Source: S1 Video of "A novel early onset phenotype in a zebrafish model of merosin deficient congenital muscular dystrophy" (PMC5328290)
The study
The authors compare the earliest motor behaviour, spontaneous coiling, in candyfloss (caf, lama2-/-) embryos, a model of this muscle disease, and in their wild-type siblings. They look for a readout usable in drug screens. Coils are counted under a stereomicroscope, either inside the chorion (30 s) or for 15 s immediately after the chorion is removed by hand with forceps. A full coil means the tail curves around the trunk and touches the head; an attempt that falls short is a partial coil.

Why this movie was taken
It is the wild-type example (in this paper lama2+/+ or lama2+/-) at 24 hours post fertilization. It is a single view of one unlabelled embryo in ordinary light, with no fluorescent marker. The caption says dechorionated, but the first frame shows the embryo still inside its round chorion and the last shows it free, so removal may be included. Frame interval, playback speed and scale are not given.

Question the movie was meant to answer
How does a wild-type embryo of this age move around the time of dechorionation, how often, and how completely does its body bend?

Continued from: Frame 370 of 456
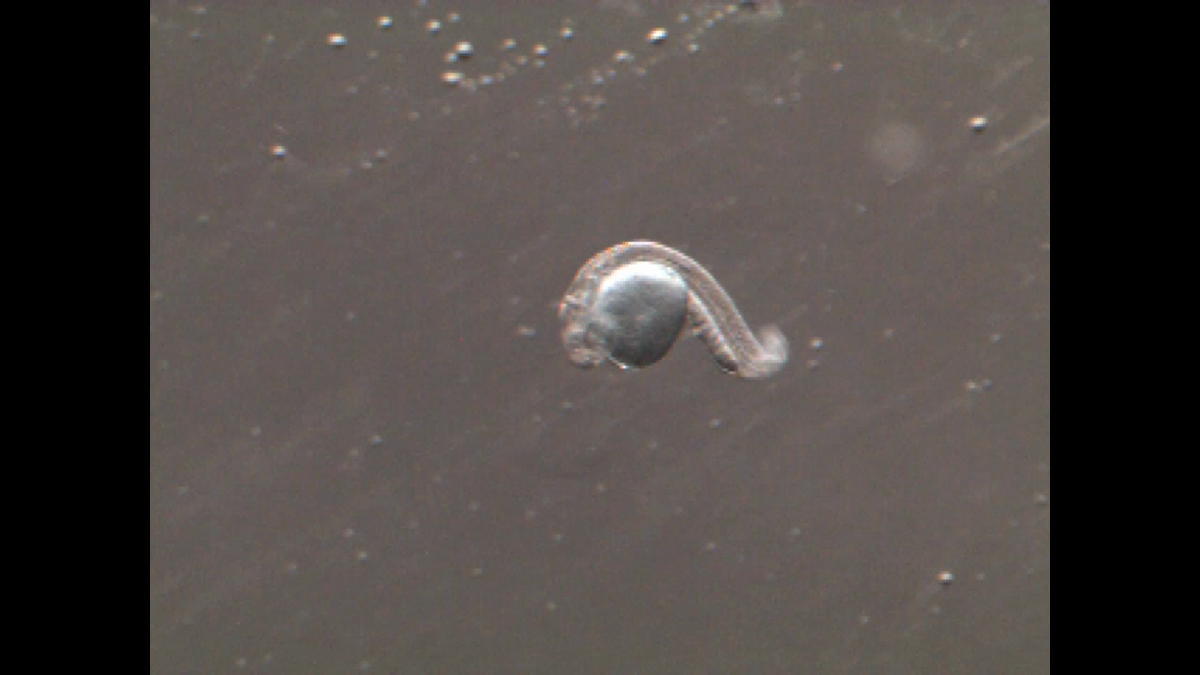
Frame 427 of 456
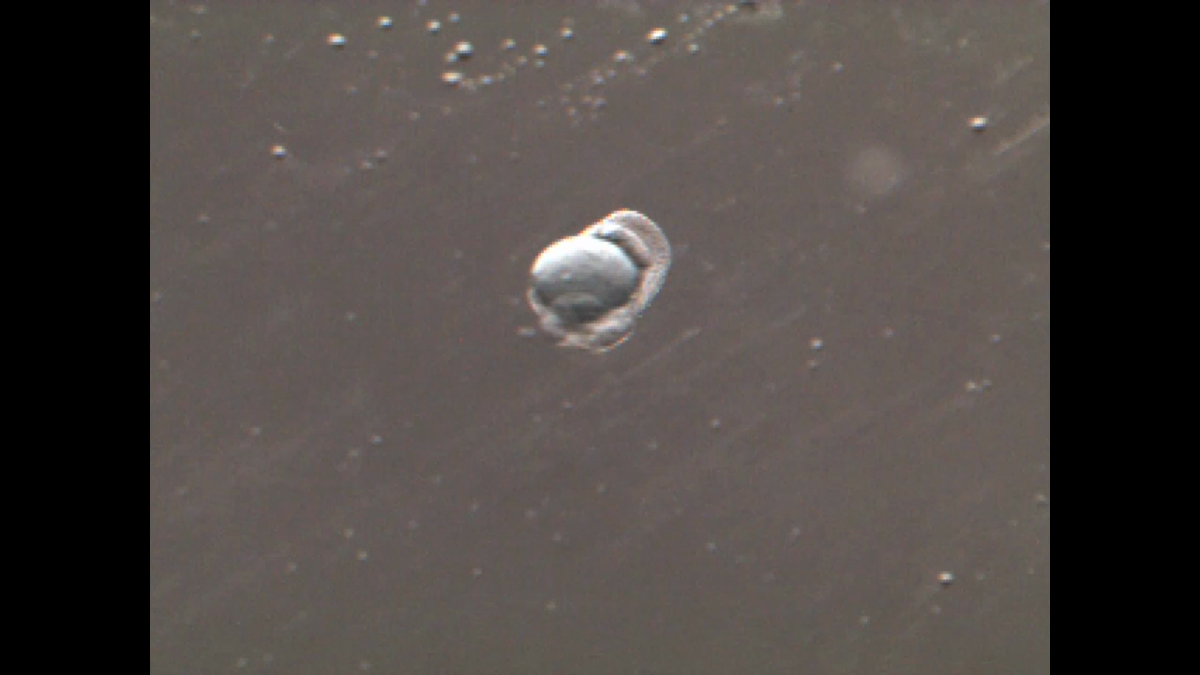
The freed embryo's motor system keeps driving bends in rapid succession, and they follow a repeating order. The tail sweeps to the head's side, passes close beside the head and merges with its outline as the body folds tightly against the yolk, then is thrown out in a blur. A sharp fold near the yolk extension next carries the tail back over the trunk, with the other flank in view. After it extends, a second sweep again brings the tail end against the head's outline, and the embryo ends folded. In other work, embryos of about this age make double coils, two successive bends with one to each side (PMC8492062). Here the flank facing the viewer reverses between the two kinds of bend, which suggests opposite sides without proving it.

The folds show no obvious weakening, as expected if muscle attachments hold under repeated load. The two sweeps past the head are the best candidates for full coils so far, but overlap in one view does not prove contact. In the final posture, segmented-looking tissue, probably somite muscle, wraps the yolk's flank to the head and the tail tip is hidden.

No forceps are present. Spontaneous firing would explain the repetition, but such sustained activity makes lingering arousal from handling more plausible than I suggested.

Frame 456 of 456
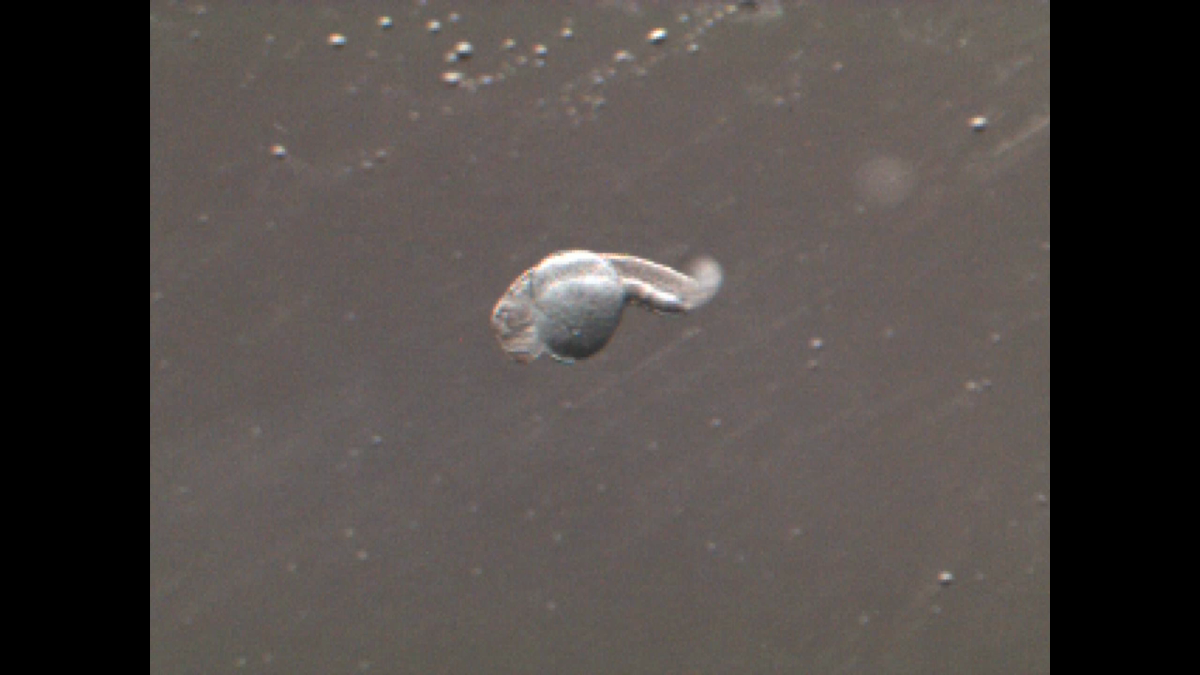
The freed embryo unfolds, pauses and then bends strongly again, so its spinal circuit is still driving axial muscle when the movie ends. As the fold opens, trunk and tail separate from a hairpin beside the yolk, so the tissue along the yolk's flank was probably both. The tip is seen only later, beside the rear trunk; whether it touched the head while folded cannot be told. The tail stands out almost straight, consistent with relaxing muscle and notochord recoil. It then sweeps across the yolk toward the head's side, its tip passing near the head with a gap, folds back and swings out, its tip still blurred.

The yolk and head turn during this sweep, and the embryo ends with its other flank in view, so strong bends again probably roll the body and hide which side contracts.

This wild-type embryo showed no clear bend in its chorion until the forceps were around it, but bent deeply and repeatedly once free, as expected of intact muscle attachment. Space, handling and chance timing cannot be separated, and no unambiguous head contact is seen. Whether mutants bend less needs their own movie.

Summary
In other work, day-old zebrafish coil because electrically coupled spinal neurons fire in bursts and excite axial muscle, which bends the body if its fibres stay anchored between somites. Times are frame numbers, since the frame interval is unknown. Before handling, the embryo only rocks with its chorion in a fading swing of about 15 frames (1–125), and no coil is visible up to 161. The tail shifts, probably passively, by 170. The first clearly active movement comes at 181–182, with forceps over the chorion but before the prongs on the yolk side close, and brisk turns follow by 200. Spontaneous, touch-evoked and passive movement cannot be fully separated there. The chorion creases, recovers and stretches under load (200–222). The embryo squeezes out through a side opening (236–243) and is fully free by 251, its tail straightening, probably through notochord recoil and muscle relaxation. A tail bend starts by 256, deep bends follow (264–279), and after slow relaxation further pairs of bends come at 345–391 and 399–432. Another bend begins at 441 and the embryo is still moving at 456, as expected of intact muscle attachment.

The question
The movie answers this partly. Undisturbed in its chorion, the embryo makes no visible coil. After release it bends deeply and repeatedly, often as two successive bends, with bouts starting at about 264, 345, 399 and 441, so the intervals shorten (81, 54 and 42 frames). Rates per second cannot be given without a frame interval, and manipulation obscures counts at 170–243. Completeness stays uncertain: the tail end passes beside the head and merges with its outline at 377–380 and 418–420, the best candidates for full coils, but overlap in one view does not prove contact. Deeper bending after release may reflect space, handling or chance. In the study's caf movie, one mutant shows only small tail bends soon after release and then keeps its tail extended. That contrast fits weaker coiling, but two embryos cannot establish a difference.

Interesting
First, two bends recur in the same order with shortening intervals (264–432). In other work, double coils, one to each side, appear at about this age (PMC8492062). The repetition is fairly certain; alternating sides are only suggested by the flank reversals. High-speed filming from above, with glutamatergic transmission blocked in some embryos, would test whether these are double coils.

Second, the free embryo shows its opposite flank after strong bends (by 370, and again by 456). Sideways bending around a heavy yolk probably makes it roll. The flank changes are fairly certain, the mechanism moderately so. Two-angle high-speed filming could test it and show whether single views miss head contact.

Third, the yolk elongates as the chorion narrows, then bulges through the opening and rounds up after escape (222–251). The yolk cell's cortex and covering epithelium may recover shape elastically. Deformation is fairly certain, though optical distortion may contribute; the mechanism is a guess. Measured compression with and without actomyosin inhibition would test it.

